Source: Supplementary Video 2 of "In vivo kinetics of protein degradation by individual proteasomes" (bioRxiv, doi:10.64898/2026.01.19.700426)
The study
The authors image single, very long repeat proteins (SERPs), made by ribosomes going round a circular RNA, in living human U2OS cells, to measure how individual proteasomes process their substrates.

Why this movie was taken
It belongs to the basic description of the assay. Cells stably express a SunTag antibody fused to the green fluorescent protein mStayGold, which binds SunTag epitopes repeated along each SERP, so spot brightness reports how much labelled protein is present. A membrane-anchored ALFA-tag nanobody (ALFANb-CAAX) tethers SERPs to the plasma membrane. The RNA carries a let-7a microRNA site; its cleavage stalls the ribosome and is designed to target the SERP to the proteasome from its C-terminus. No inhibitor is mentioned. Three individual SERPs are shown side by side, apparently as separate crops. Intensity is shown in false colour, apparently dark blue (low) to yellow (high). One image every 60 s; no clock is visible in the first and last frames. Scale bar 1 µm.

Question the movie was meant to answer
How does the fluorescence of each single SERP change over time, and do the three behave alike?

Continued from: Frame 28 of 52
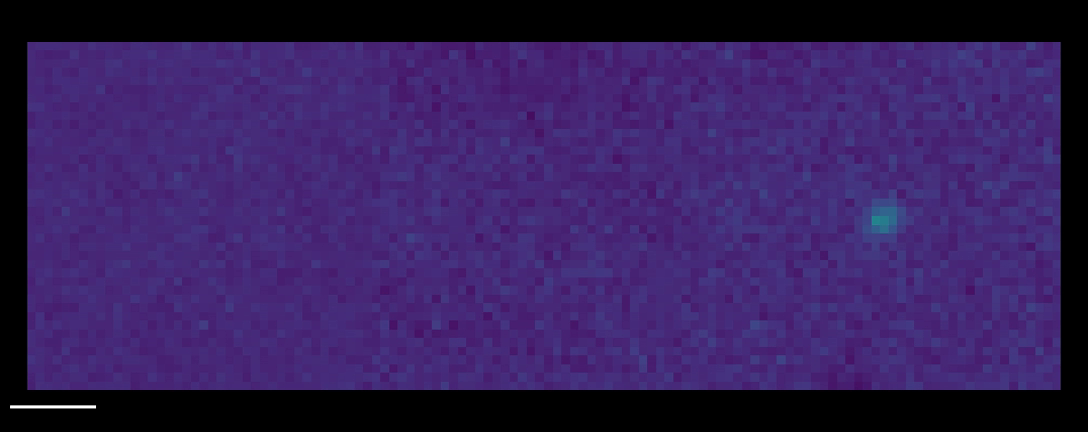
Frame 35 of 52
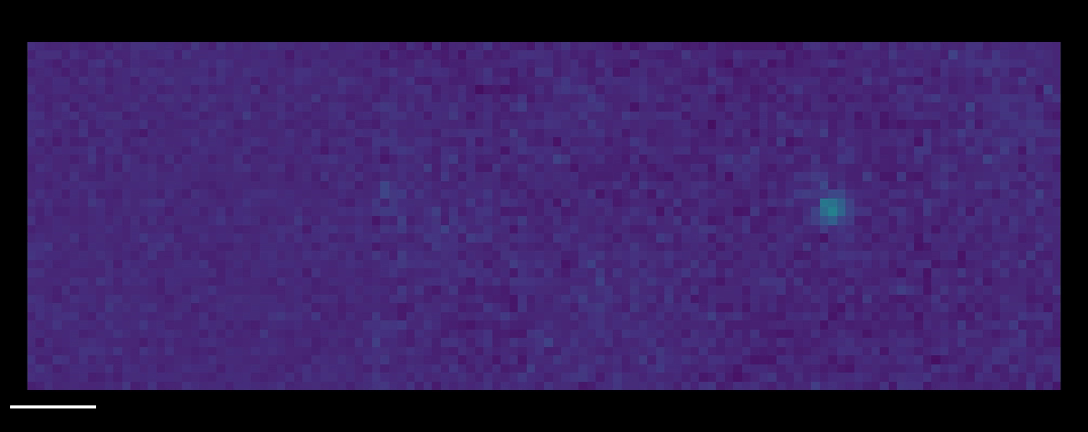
The third SERP is still a partly consumed remnant, and no proteasome removes measurable chain from it during these seven minutes. Its signal stays a little below mid-scale throughout, varying only within flicker; the image at about 31 minutes is an exact repeat of the one before, so that minute adds no independent evidence. The arrest has now lasted about eighteen minutes, several times longer than the other two chains needed to disappear from a similar level. A brief pause is therefore unlikely, leaving a lasting jam or a released remnant that no new proteasome has engaged; unchanged brightness fits both.

The remnant mostly moves 0.4 µm or less per minute, then about 1 µm in the last minute, its largest step so far. It stays as bright and compact, so it is probably still tethered, since even this step is slow for one lipid anchor. Cell or membrane movement, or fewer bound nanobodies, could explain it; one step cannot show release from a proteasome. The first two SERPs do not return.

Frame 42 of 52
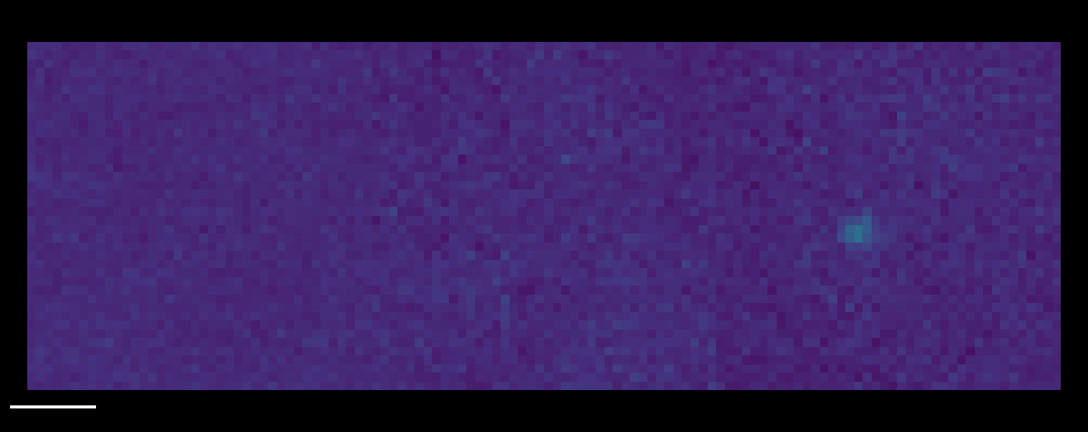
The third SERP remains a partly consumed remnant, with at most a slight further loss of labelled chain after an arrest of more than twenty minutes. Its peak weakens over the last three minutes, but the first of these drops is mainly a broader spot with the same total signal. Only in the last two images is the total lower, by roughly a fifth, which is about twice the usual scatter. A proteasome that resumes threading, or a new one that captures a released remnant, could do this, but so could a small focus change, slow bleaching or the step of about 0.75 µm in one of those minutes, so I would not yet call it degradation. The remnant's other steps are mostly 0.2–0.7 µm, so it is probably still tethered.

A weak labelled particle appears within about 1 µm of where the first SERP was last seen at about 38 minutes, moves 0.4–0.5 µm per minute, brightens slightly and is gone by 41. After more than twenty minutes without signal, it is probably another molecule entering the area, but a short remnant returning to focus cannot be excluded, so complete consumption of that chain is slightly less certain. The middle SERP does not return.

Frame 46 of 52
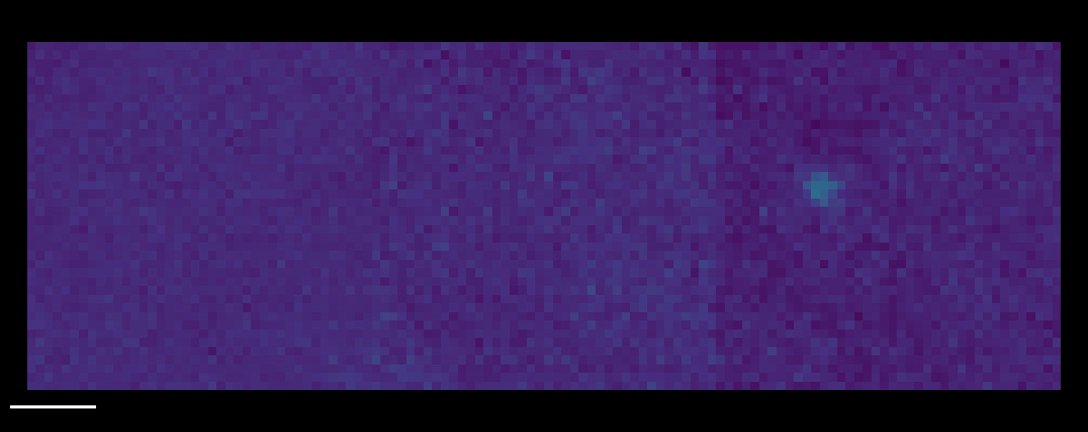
The third SERP shows no further progressive loss of labelled chain, so a proteasome threading it steadily again, which I raised last time, now looks unlikely. Its peak recovers slightly after one minute, then varies only within flicker and ends about as weak as four minutes ago, roughly a third of the way up the scale. The other two chains would have largely vanished from a similar level in that time. The remnant still looks somewhat dimmer than in the earlier plateau; a brief bout of threading that halted again, slow mStayGold bleaching or a small change in membrane height could each explain that. The arrest has lasted nearly thirty minutes apart from this dip, and a jammed proteasome and a released remnant still look the same.

The remnant stays compact and takes changing steps of about 0.2–0.7 µm per minute, so it is probably still tethered. The first two SERPs remain undetectable.

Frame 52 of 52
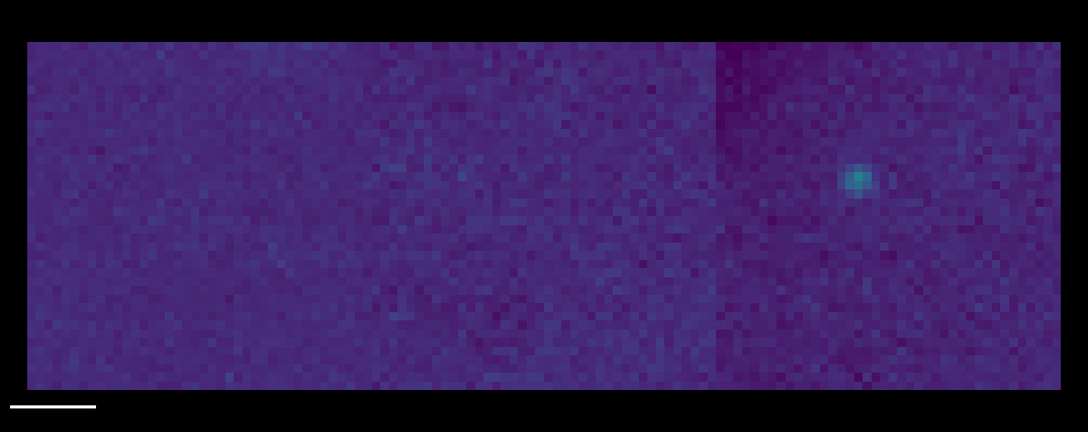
The third SERP ends the movie as a stable, partly consumed remnant: over these six minutes no proteasome removes measurable chain from it. Its peak is slightly stronger than six minutes ago because the spot is sharper; its total does not rise and stays roughly 10–15% below the long plateau before about 40 minutes. That small deficit is not progressing, and a brief bout of threading that halted again, slow mStayGold bleaching or a change in membrane height could each account for it; its surroundings have dimmed too, which favours the last two. The arrest has lasted about 35 minutes, although the other two chains vanished from a similar level in about three. A jammed proteasome and a released, unrecaptured fragment still look identical.

The remnant moves 0.2–0.5 µm per minute, so it is probably still tethered. A weak labelled particle appears about 2 µm away at 50 minutes and is gone a minute later, probably an unrelated molecule passing through.

The first two SERPs stay undetectable. The three therefore do not behave alike: two fade to background, consistent with processive, near-complete degradation, while the third starts later and stops partway. Three molecules cannot show how common that is.

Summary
A ribosome circling an RNA makes each SERP, whose repeated epitopes bind many mStayGold antibodies, while ALFANb-CAAX holds it at the plasma membrane. Let-7a cleavage should stall the ribosome and direct the chain to a proteasome, which would thread it in from the C-terminus and displace antibodies, so dimming reports chain consumed. Proteasomes, ribosomes and ubiquitin are not visible, so their roles are inferred; the authors report that MG132 and marizomib abolish such decays.

All three SERPs begin heavily labelled, their cores clipped at the top of the scale. The first loses signal steadily from about 2–3 minutes, the middle from about 4–5. Both fade to background by about 13–14 minutes, the middle trailing by roughly a minute. The third begins a sustained fall at about 6–9 minutes, at first partly hidden by clipping, drops until about 16–17, then remains a remnant with about a fifth of its early signal to 51 minutes. All three take mostly sub-micrometre steps, consistent with tethering.

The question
The movie answers partly. It shows clearly that the three SERPs do not behave alike. Two decline almost linearly to background (about frames 3–14), consistent with processive, near-complete degradation by an engaged proteasome. The third declines over about frames 7–17, then keeps its signal a little below mid-scale through about frame 40 and roughly 10–15% weaker, but still stable, through frame 52. That plateau makes bleaching a poor explanation for the losses. The movie does not give exact start times or absolute rates, because clipping hides early losses, brightness is read from a colour scale, and starting lengths are unknown. It cannot show how common each behaviour is, or whether the remnant's proteasome is still attached. One image (frame 32) repeats the one before, so times after it could be off by a minute.

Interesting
1. The third SERP's degradation halts for about 35 minutes. The authors read such incomplete decay as dissociation of the substrate from the proteasome; a jammed proteasome, or a spot that held two SERPs of which only one was degraded, would look the same here. The arrest is secure, its cause is not. Co-imaging a tagged proteasome subunit and comparing p97 or deubiquitinase inhibition would help.

2. All three SERPs fall at similar absolute rates once decline is under way, each losing very roughly 8–9% of its early signal per minute, and the third does so until it stops. Different proteasomes may thread this repeat at similar, nearly constant rates, and the arrest looks like an abrupt stop rather than slow threading throughout. I am moderately unsure with three molecules. Unclipped intensities from many SERPs, calibrated to single antibodies, would give the spread; a harder-to-unfold repeat should slow it.

3. The third remnant stays membrane-confined and moves about as much as the full chain did. Mobility may be set by a few anchors near the surviving N-terminal end rather than by chain length. This is tentative, as cell movement is uncorrected. Faster imaging with a membrane reference and altered nanobody levels would test it.

